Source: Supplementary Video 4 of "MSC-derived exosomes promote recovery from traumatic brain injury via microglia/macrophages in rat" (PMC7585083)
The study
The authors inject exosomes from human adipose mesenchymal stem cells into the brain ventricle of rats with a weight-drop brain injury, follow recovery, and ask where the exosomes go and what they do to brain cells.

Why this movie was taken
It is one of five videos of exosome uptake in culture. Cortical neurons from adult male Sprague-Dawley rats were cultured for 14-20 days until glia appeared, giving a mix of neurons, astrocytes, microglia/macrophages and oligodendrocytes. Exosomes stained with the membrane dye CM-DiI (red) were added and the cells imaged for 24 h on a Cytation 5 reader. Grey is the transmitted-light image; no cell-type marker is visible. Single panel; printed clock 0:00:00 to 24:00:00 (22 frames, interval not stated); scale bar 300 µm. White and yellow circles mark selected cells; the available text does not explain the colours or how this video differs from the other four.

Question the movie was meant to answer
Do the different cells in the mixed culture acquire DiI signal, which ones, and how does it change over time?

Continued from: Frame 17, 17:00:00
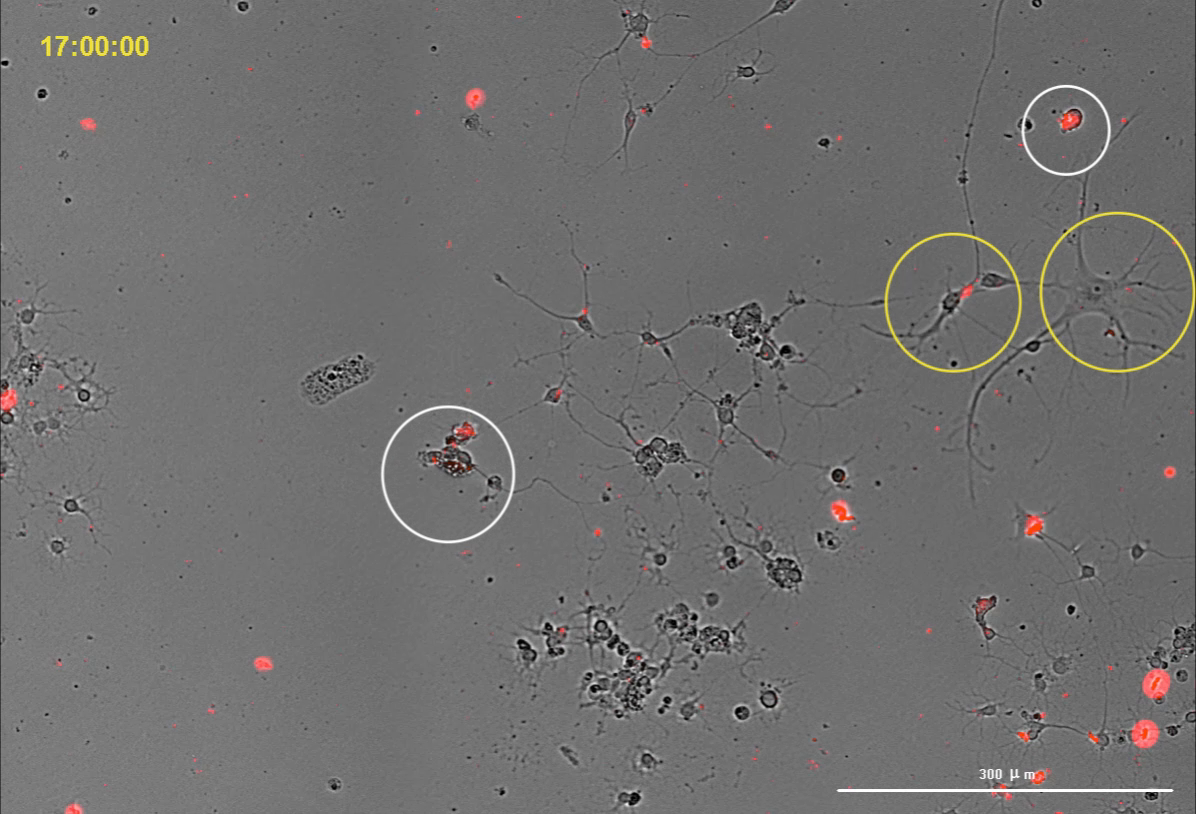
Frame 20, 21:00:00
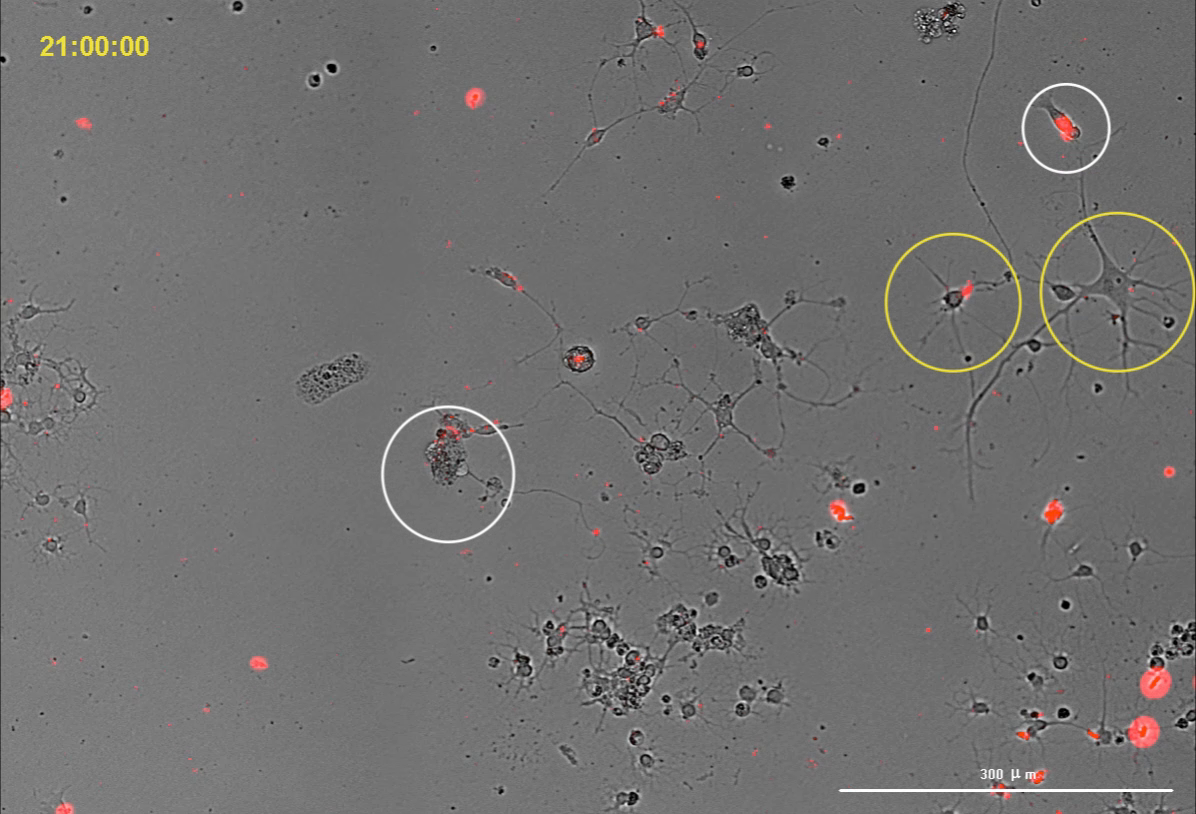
Dye-bearing cells keep reorganizing while the left neuron holds its deposit. The newly white-circled body proves to be an adherent, probably living cell: it spreads onto the right neuron's upper process by 18 h, rounds up by 20 h and elongates by 21 h, with CM-DiI filling much of its body. This strengthens the case for uptake by motile phagocytic glia, though membrane-bound dye would move with it too.

The small cell between the circled neurons detaches from the deposit and settles beside the right soma, largely unlabelled, so lasting dye transfer to it is not evident. The left neuron's long upper process is displaced sideways in the same direction, about 30 µm, as if tugged by the departing cell. The deposit stays on the left soma's edge, and faint flecks now lie over that soma, far weaker than in the white-circled cell; spill from the deposit could explain them. The left cell loses its thick lower process and bears fine radial branches, which makes its neuronal identity less certain. The right soma remains without diffuse label.

Near the top, the multipolar cell keeps its captured deposit while a labelled cell enters, and by 21 h several neighbours carry dye. Centrally, a labelled branched cell becomes bipolar and migrates with dye along its body. Another labelled cell apparently crawls to the lower white-circle mass. The rounded, dye-containing cell nearby is new at 21 h.

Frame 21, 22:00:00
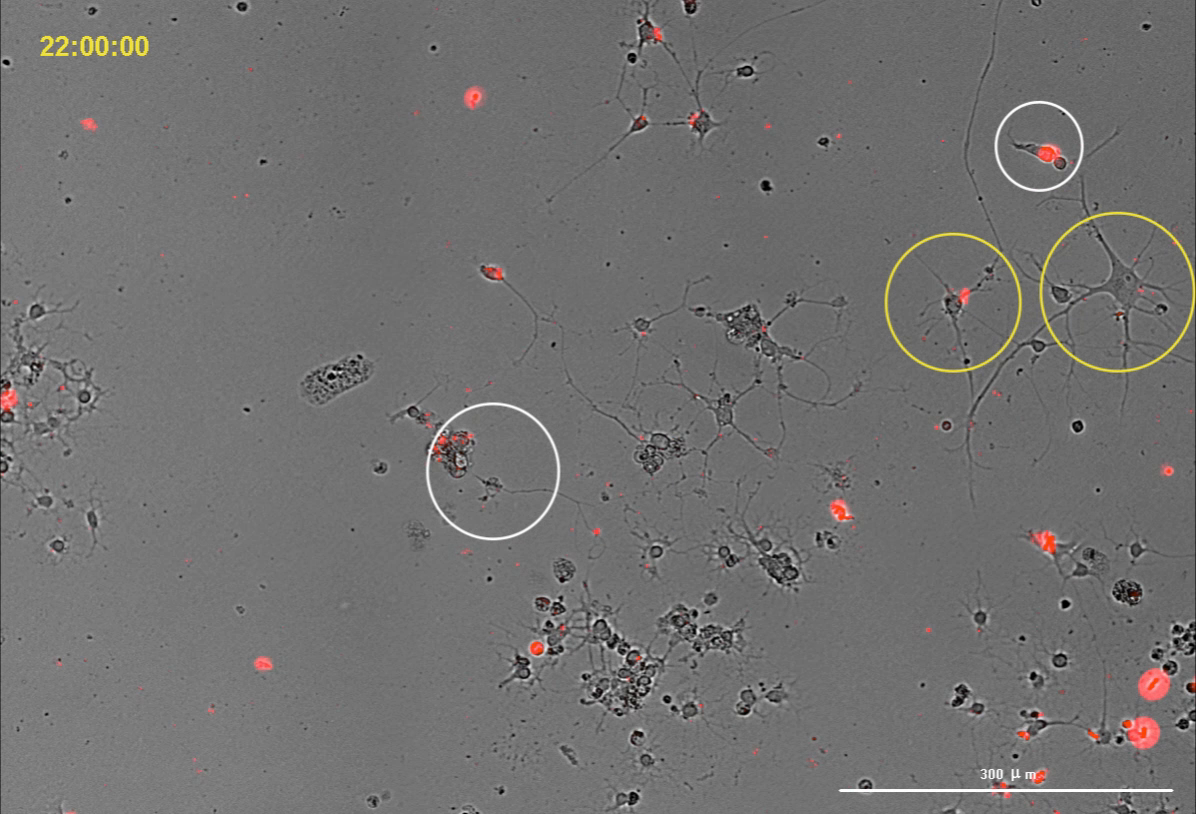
Dye-bearing cells draw their CM-DiI into tighter deposits as they move, which fits cargo being gathered into perinuclear endosomes and lysosomes, although a change in cell shape could concentrate the dye as well. The upper white-circled cell leaves the right neuron's upper process, moving about 30 µm with its label now rounded behind a tapered, unlabelled extension and a round body touching it. The central bipolar cell likewise gathers its dye into its soma and keeps its long process.

The labelled cell above the lower-right group shifts toward a small branched cell and spreads against it, with no visible dye transfer. Beside the lower white-circle mass, the labelled extension disappears and a faintly flecked branched cell lies on the opposite side, possibly the same cell. The round labelled cell near there is gone, so it was probably loosely attached.

The left neuron's lower process thickens again, so the loss I described at 21 h was reversible. Its deposit stays at the soma's edge, and neither circled soma gains diffuse label.

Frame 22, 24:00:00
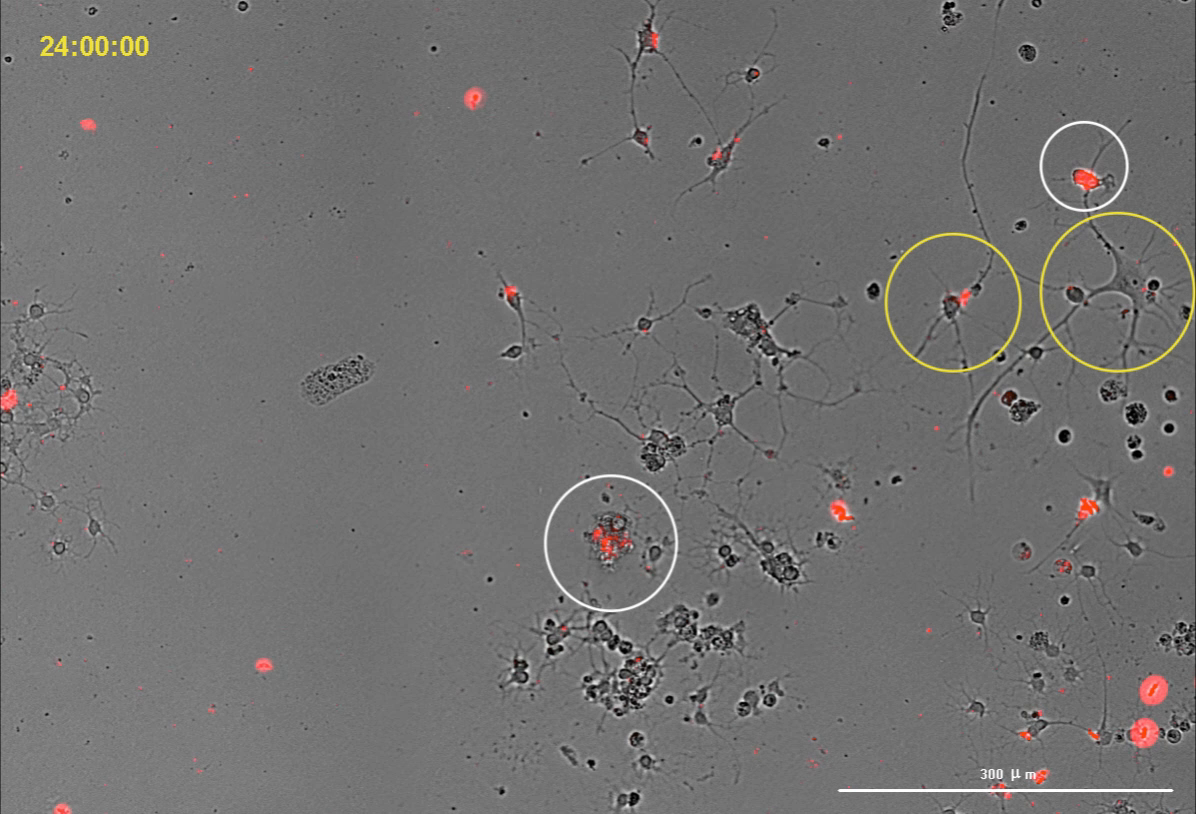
By 24 h, strong CM-DiI label belongs mainly to small motile or branched cells, probably microglia/macrophages or other glia. The circled neuronal somata still lack diffuse label, although faint flecks remain over the left one at a few percent of the white-circled cell's signal. The upper white-circled cell crawls back about 40 µm onto the right neuron's upper process and rounds up, its body nearly filled with dye. The labelled lower-right cell moves a similar distance and branches, with its cargo gathered at one pole. Carriage through repeated shape changes favours endocytosed cargo, though membrane-bound dye remains possible.

The lower white-circle mass is gone from its place, together with the small cell tethered beside it and that cell's long process. A flatter, flecked mass lies about 160 µm away, over the aggregate near which the process had ended. Collective crawling along the process, floating and resettling, or a different mass could explain this.

The left neuron rebuilds a second lower branch while its deposit stays at the soma's edge. The small cell beside the right neuron rounds up and bears a fleck, perhaps only attached. Uptake therefore looks unequal between cells, but without cell-type markers or optical sections, neither identity nor internalization is proven.

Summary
In this mixed culture, anchored process-bearing cells share the dish with small motile cells that meet, bind and apparently collect exosome-derived dye. At 0 h, CM-DiI lies mostly in free aggregates and the process-bearing cells are essentially unlabelled. About half of the loose round bodies leave in the first hour, when the dish also shifts. By 5 h, compact dye stays with small branched cells at lower right and with granular bodies in the lower white circle. From 8 to 12 h, a motile cell in the left white circle carries its dye about 260 µm while reshaping, as expected of a microglial cell/macrophage holding phagocytosed cargo. Between 14 and 17 h, branched cells near the top and centre gather aggregates that had lain apart from their somata. To 24 h, other labelled cells crawl, spread and round up with their dye. The probable neurons keep their somata in place. The left one holds a deposit at its soma's edge from 5 h to 24 h, with only faint flecks over the soma from about 20 h; the right soma gains no diffuse label.

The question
The movie answers this partly. Some cells do acquire CM-DiI: small motile or branched cells, probably microglia/macrophages or other glia, gain compact signal from about 5 h and retain it as they move. The 8 and 12 h frames (left white circle), the 14 to 17 h frames (top multipolar cell) and the 21 and 24 h frames (upper white circle) show this best. The circled probable neurons carry attached specks and one persistent deposit, without clear somatic uptake, though weak signal may fall below the display floor. Small labelled patches roughly triple in number, some being settled particles, but many cells stay unlabelled. In companion Videos 2, 3 and 5, white circles also track cells that gain dye, while yellow circles in Videos 3 and 5 mark branched cells that mostly do not. In other work, microglia take up DiI-stained vesicles more efficiently than astrocytes (PMC10313565). Cell type is unproven without markers, and internalization without optical sections. No dye-only control is evident, and cells can also take up particles of a similar membrane dye (PMC12087298).

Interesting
First, neighbouring cells differ in uptake: many branched cells at lower centre remain largely unlabelled, and several aggregates lie uncollected from 5 to 24 h, while the top multipolar cell gathers two. Motility, reach or phagocytic capacity may limit uptake more than dye supply. I am moderately sure of the pattern, less of the cause. Single-cell tracking with IBA1, GFAP, OLIG2 and MAP2 staining, plus cytochalasin D and a dye-only control, would test it.

Second, the left neuron keeps a deposit at its soma's edge for 19 h, even as another cell contacts it. This could mean strong adhesion with slow entry. I am confident it persists, not where it lies; confocal imaging with a surface-dye quencher and LAMP1 could tell.

Third, arbors are lost and some regained: the left neuron's lower process thins by 21 h and branches again by 24 h, and a central cell's arbor vanishes by 12 h before branched cells reappear there. The small branched cell in the left white circle is lost for good after 4 h, as round bodies crowd it. Reversible retraction is plausible for the first two, with replacement possible centrally, and degeneration or clearance for the last. Minute-scale imaging with a cytoskeletal reporter and vehicle-treated cultures would separate these and show whether exosomes matter.

